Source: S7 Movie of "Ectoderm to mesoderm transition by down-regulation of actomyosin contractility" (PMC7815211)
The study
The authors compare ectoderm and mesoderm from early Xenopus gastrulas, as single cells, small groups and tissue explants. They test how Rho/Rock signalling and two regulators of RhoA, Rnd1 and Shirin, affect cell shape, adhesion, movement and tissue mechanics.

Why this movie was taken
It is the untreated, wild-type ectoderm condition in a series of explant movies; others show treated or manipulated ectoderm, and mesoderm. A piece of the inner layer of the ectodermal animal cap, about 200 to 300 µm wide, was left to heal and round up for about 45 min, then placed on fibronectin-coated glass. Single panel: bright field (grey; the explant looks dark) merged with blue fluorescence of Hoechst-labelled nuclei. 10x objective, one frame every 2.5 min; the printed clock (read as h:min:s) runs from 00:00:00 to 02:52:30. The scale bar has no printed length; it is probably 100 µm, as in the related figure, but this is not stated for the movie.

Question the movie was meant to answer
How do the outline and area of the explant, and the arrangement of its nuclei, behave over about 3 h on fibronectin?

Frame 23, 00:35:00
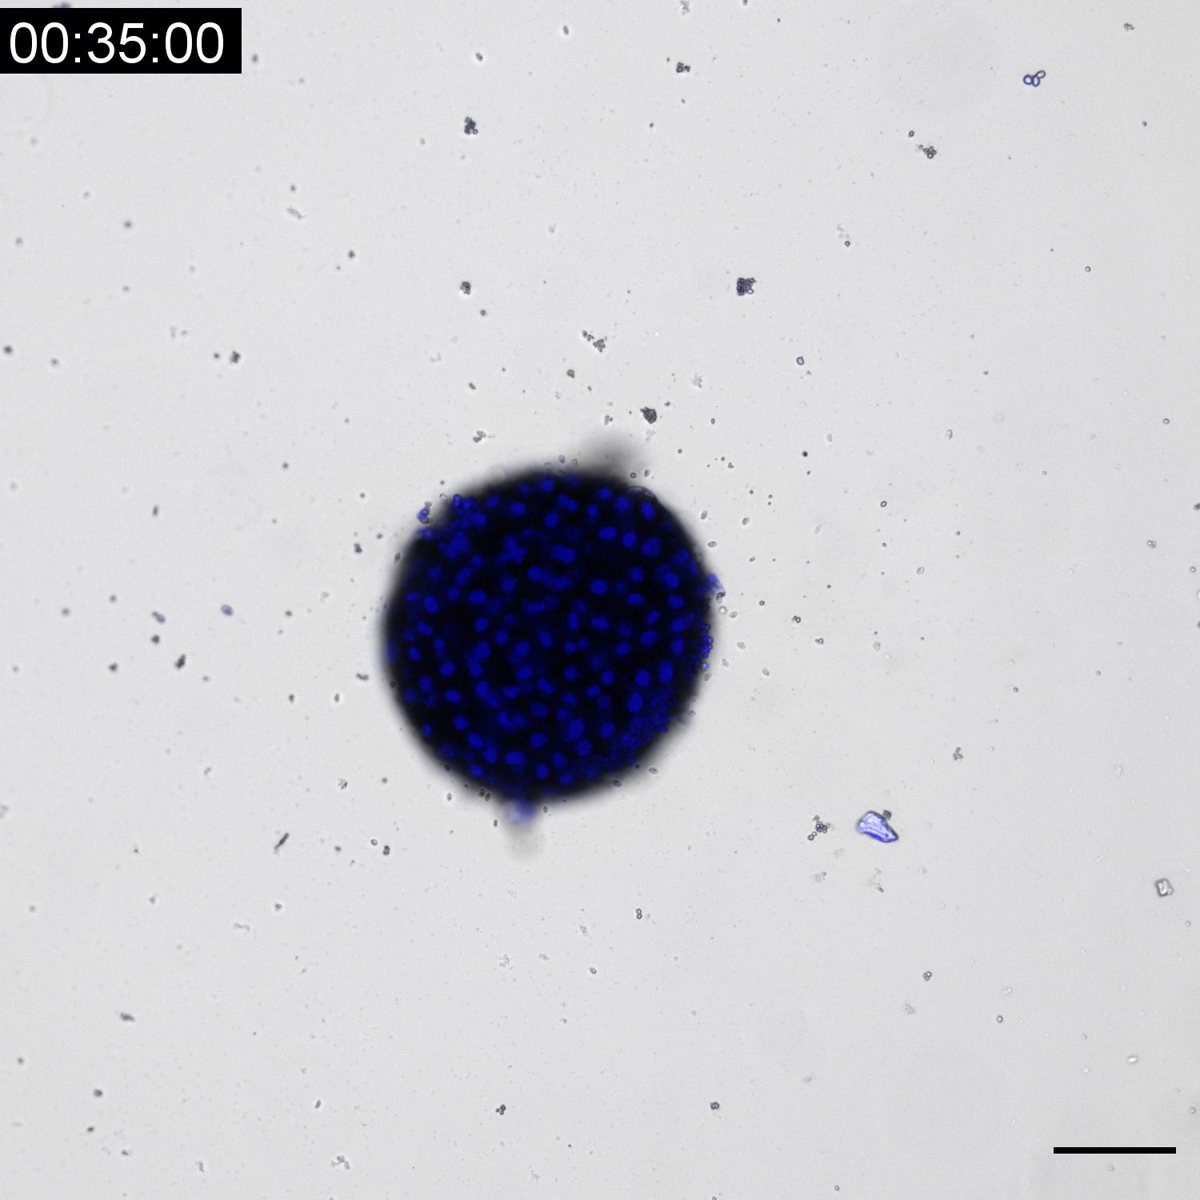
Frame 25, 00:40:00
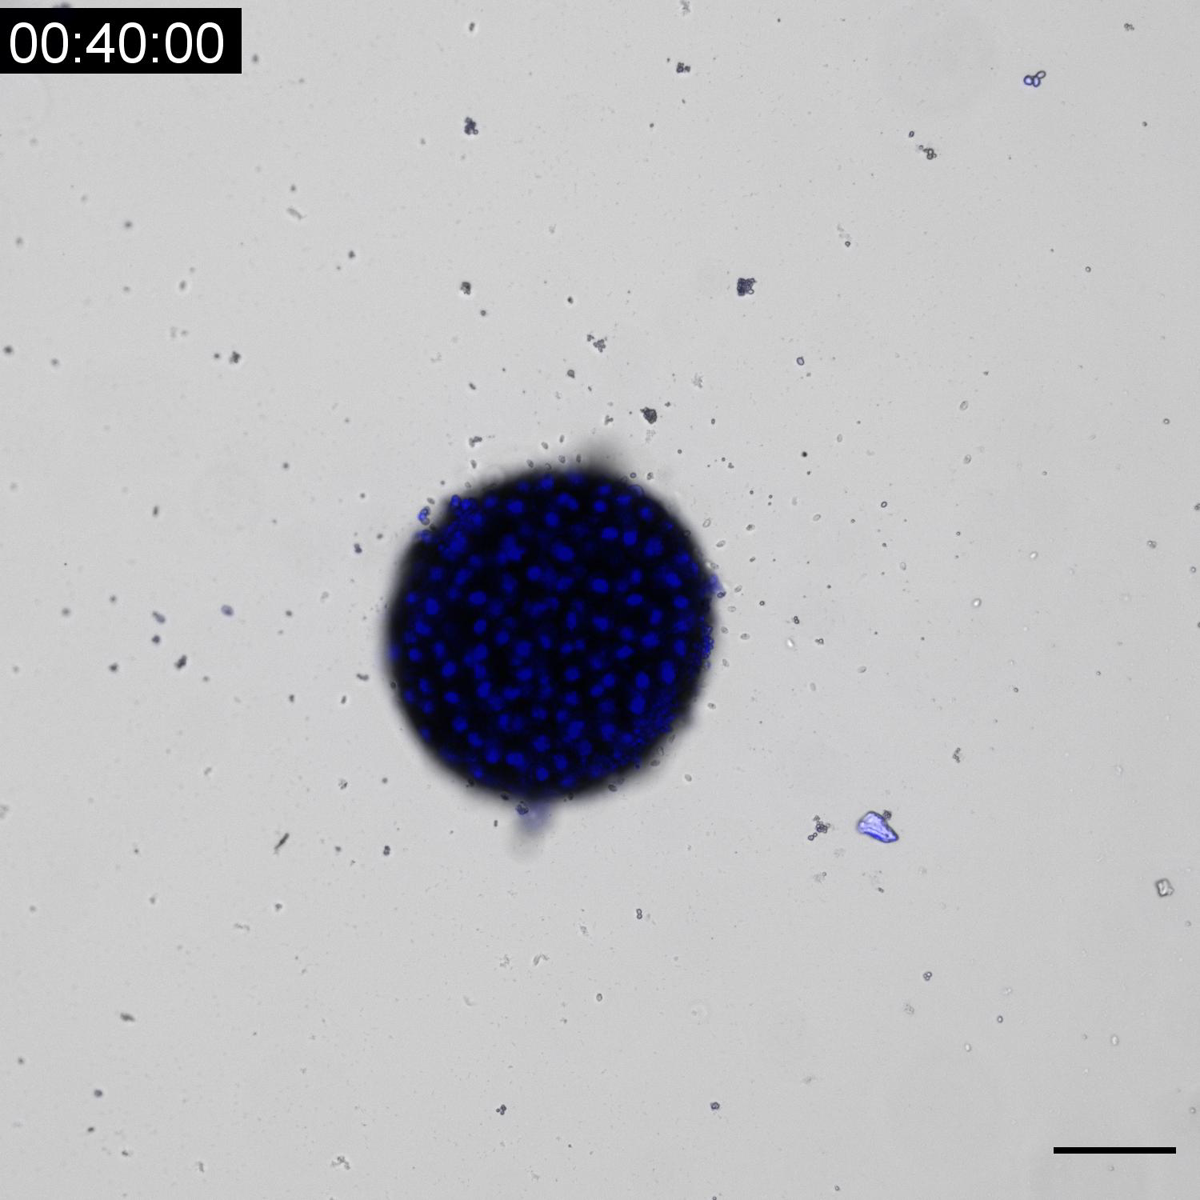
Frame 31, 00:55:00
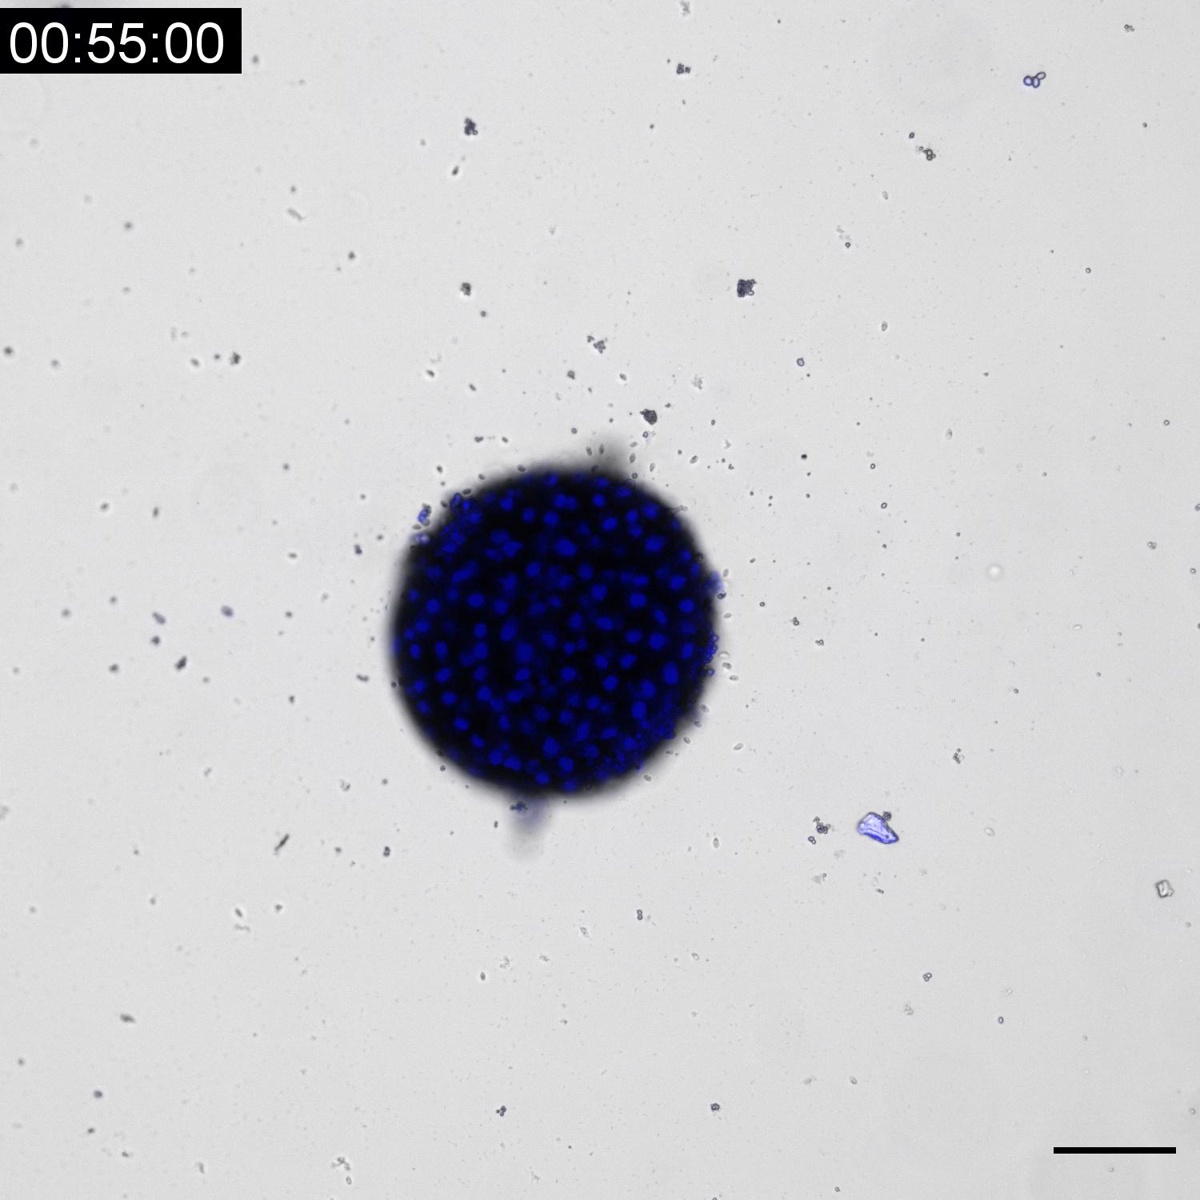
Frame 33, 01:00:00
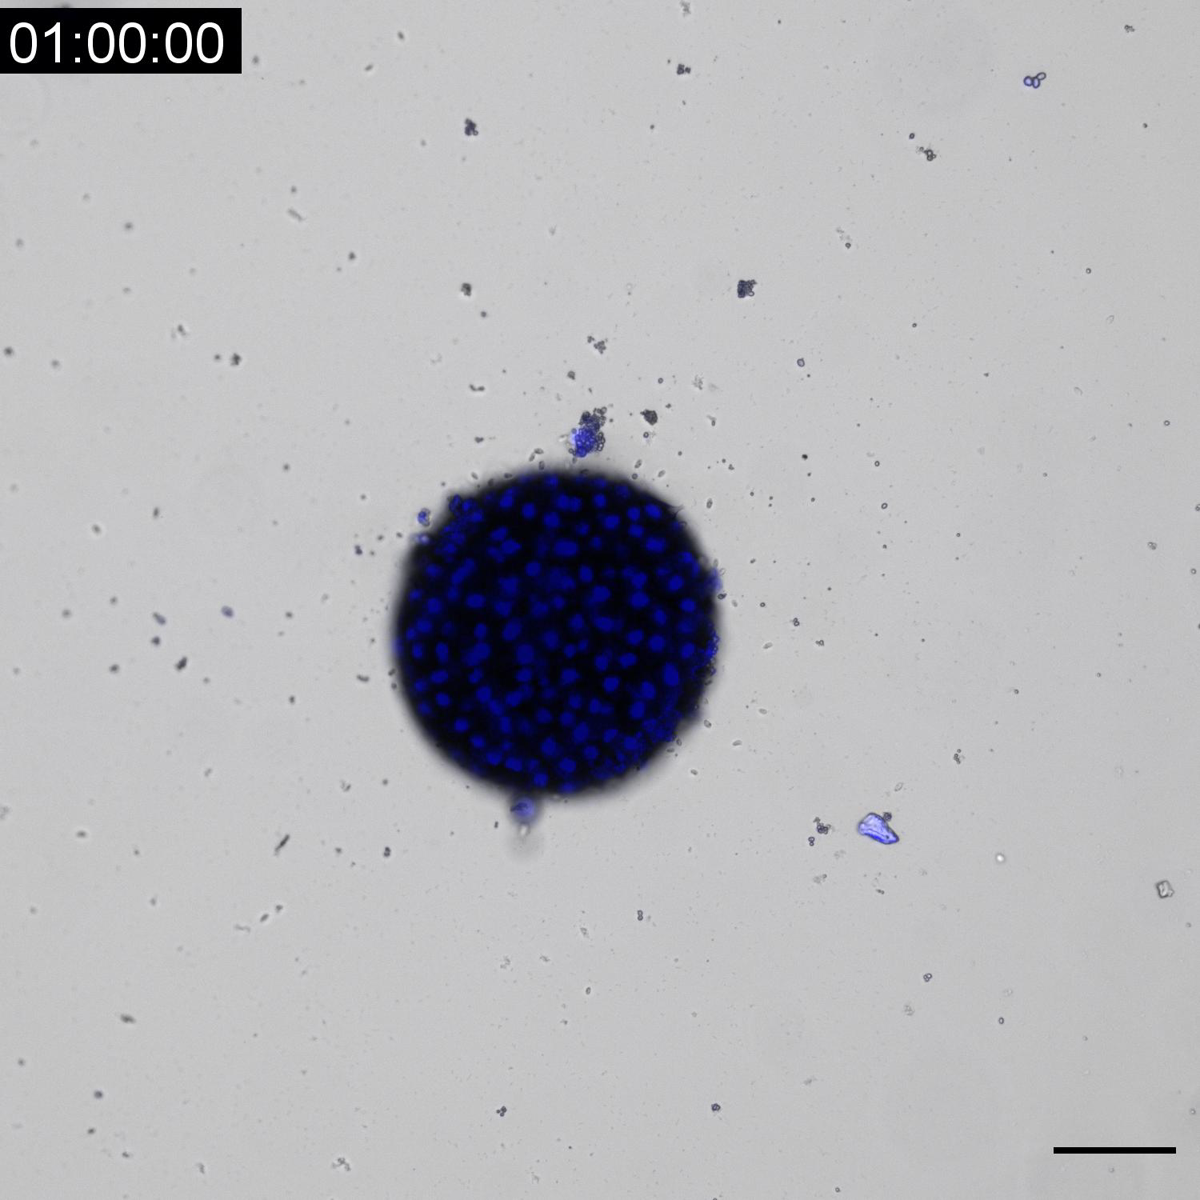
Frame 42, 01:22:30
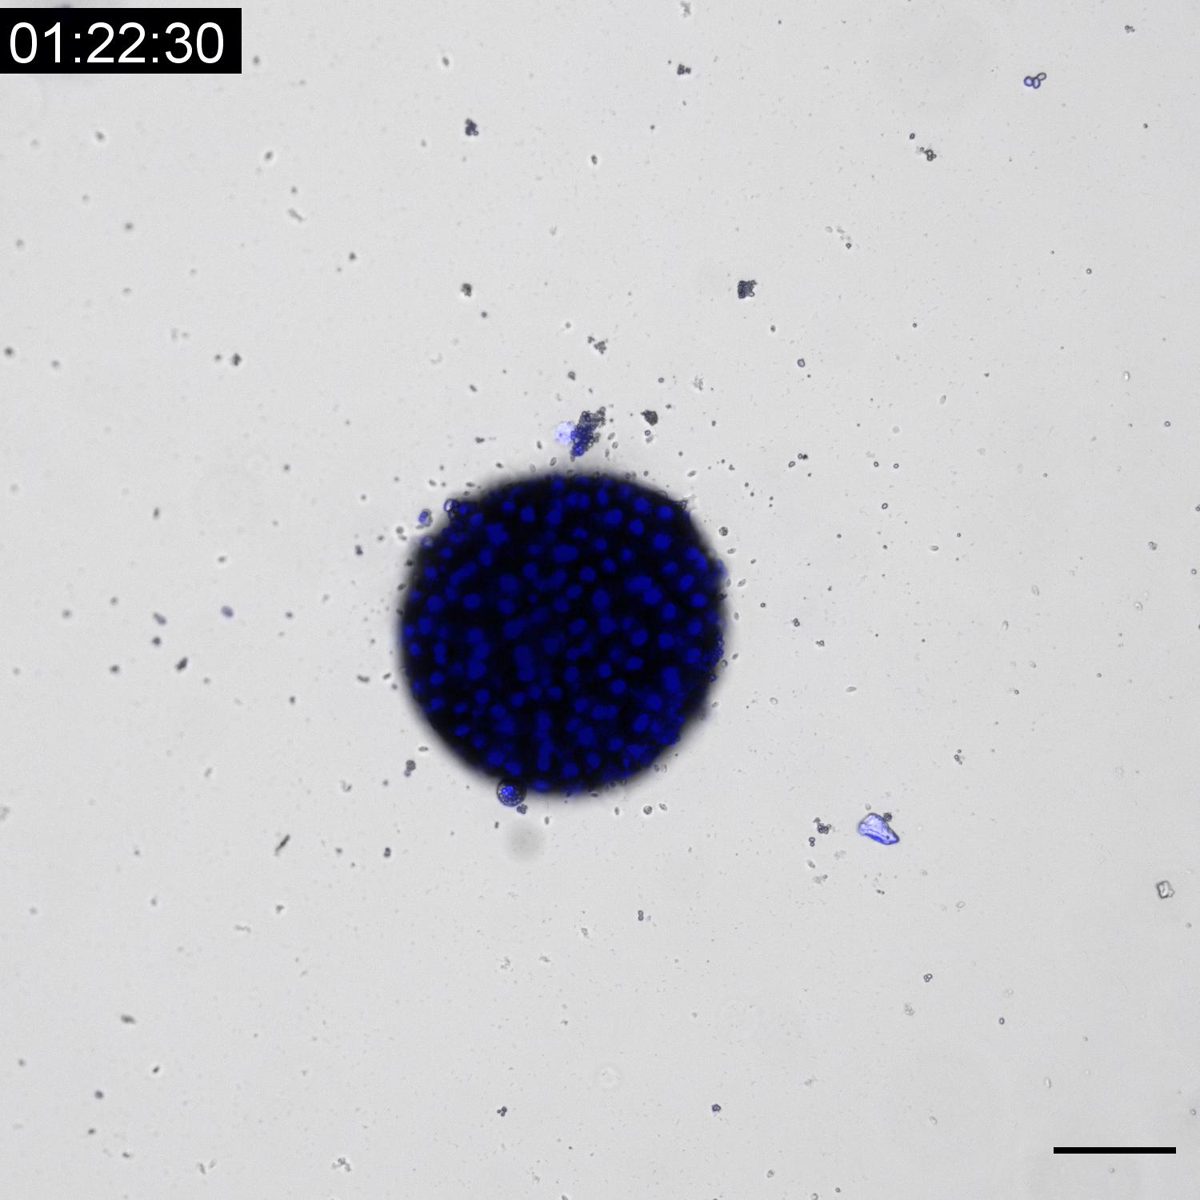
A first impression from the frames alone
The tissue outline travels toward the first protrusive shoulder about three times farther than its basal nuclei. Seen: between 00:35:00 and 02:52:30 the outline's centre moves about 34 µm relative to fixed particles, toward the shoulder that first makes sheets, while the in-focus nuclei as a group move only about 10 µm (if the bar is 100 µm). Inference: the upper mass may lean or roll over a partly anchored base, so an uninduced ectoderm mass could break symmetry and move as a unit without any cell emigrating. In other work, cell aggregates on adhesive substrates have been reported to migrate spontaneously. A tilted dish, unequal explant thickness or loss of overhang on one side could also shift the outline.

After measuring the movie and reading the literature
Non-spreading tissue ball slides over outward-streaming base
In one movie, a frog ectoderm ball that keeps nearly the same size on fibronectin creeps about 33 µm sideways while nuclei at its base keep streaming outward, with more nuclei lost from view at the rear than at the front.

What cannot be tested comes first: the movie has no depth, and it is the only untreated ectoderm explant movie. Everything below is one explant.

The paper concludes that such ectoderm does not spread. The first reader noticed that its outline nevertheless travels, and that is right. Against a particle fixed to the glass, the outline centre moves 39-40 px between frames 23 and 78, about 33 µm if the bar is 100 µm. Both flanks take part: the upper-right edge advances and the lower-left edge withdraws.

The companion claim, that basal nuclei move far less, holds as an average, 8-9 px, but suggests the wrong picture. The base is not anchored. Nuclei fan outward around a nearly still centre, and the average is what is left when opposite motions cancel. In 7 of 7 time windows the tracked nuclei diverge by 3-7% per 25 minutes, with null and positive controls recovered. From frame 19 to 69 this should have enlarged the base 1.74-fold; the outline grew 1.03-fold and nuclei rose from 122 to 129. Nuclei must therefore leave view somewhere. They do so more at the rear, 29 of 111, than at the front, 9 of 104, in all six detection settings; in the centre gains (22 of 142) exceed losses (6 of 143).

The best reading is an outward basal stream whose rim advances at the front and is drawn in at the rear, so that the ball shifts. That rear cells climb back into the ball is inference. Several measurements weaken it. Rear nuclei also appear (18 of 112), and the net rear loss alone is not significant in the first count (p = 0.12). Rear motion is slow, outward in only 73 of 111, and 20 of 29 lost rear nuclei had moved outward. The tracking also predicts more growth than observed in S8, S9 and S10, though less markedly, so part of the mismatch may be method or hidden flattening. A rolling component fits the slow rear. Overhang loss contributes but the gap measured is too small. Tilt could choose the direction.

All five other explants opened show basal outflow too, but they grow. The paper's Fig 9A shows this explant displaced without comment; Fig 9, S7 and S8 plot no displacement or flow. Outward basal flow with detachment at a pinned rim is already described in patterned aggregates (PMC11285874). This is a possible new case of that known kind.

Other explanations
(1) Upper mass leaning over an anchored base (first reader). Against: the base is not anchored; nuclei diverge in 7 of 7 windows and the visible nuclear footprint shifts with the outline. About 0.07 as stated.
(2) Rolling of the whole ball (basal cells still, laid down in front, lifted behind). For: central nuclei nearly still, rear losses 29/111 v front 9/104, and rear nuclei nearly still (median about 1 px per 10 min). Against: front nuclei move outward at about 4 px per 10 min, new nuclei appear mostly in the centre (22/142) and not in excess at the front (16/106). A rolling component is quite possible. About 0.2 as main cause.
(3) One-sided loss of overhang. For: a blurred overhang rings the explant at frames 23-33. Against: at frames 20-26 the edge-to-nuclei gap is similar all round (8-16 px, 14 at lower left) while that edge retreats about 35-45 px, and the upper-right edge really advances. Contributes; about 0.15 as main cause.
(4) Drift, focus or tilt. Drift excluded by fixed particles. Focus change cannot carry individual nuclei sideways but can create gains and losses. Tilt could choose the direction and cannot be excluded.
(5) Passive flattening of a sphere. Fits frames 9-23, when the base expands while edges shrink; less easily explains equal or faster flow at frames 49-78 (0.074-0.075), but late active spreading would.

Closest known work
Nearest opened: PMC11285874 (passages). Cell aggregates on fibronectin micropatterns with a pinned contact line move outward at the gel surface, detach at the boundary, then flow upward and rearward in a cycle. Same: outward basal motion with a contact area that does not grow, and loss at the rim. Differs: confinement there is imposed by a pattern on soft gel and the upper return flow was measured; here it is uniform fibronectin glass, uninduced Xenopus ectoderm, and the return is only inferred. What is left as new: the co-occurrence of a net sideways shift with basal outflow in an apparently non-spreading ectoderm explant, one case.
PMC7815211 (source, opened): same movie; reports no spreading and low net intercalation.
PMC4865533 (not opened, abstract opening only): radial intercalation in amphibian epiboly, a possible source of new basal nuclei.
PMC11360141 (not opened, abstract opening only): Xenopus mesendoderm collective migration.
Spontaneously migrating aggregates ('running spheroids') are recalled from memory; two searches did not return them, so this is a lead only.

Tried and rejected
Nearest-neighbour linking gave median tracks of 3 frames and its drift template jumped to a wrong particle late; not used. Large-patch flow was checked only by injected shifts, a weak test, so nucleus-centred tracking with null and expansion controls was added. Whole-span displacement in other movies was unreliable for S10 and S11 and replaced by windowed tracking; S11 is not relied on. Overhang loss alone was tested and is too small. Stagnation-point positions scatter widely and are not interpreted. The first turnover count (31/111 rear v 14/104 front) was retested across settings; the rear-front difference survived, net rear loss taken alone did not reach significance, and 'strong outward motion at the rear' was withdrawn.

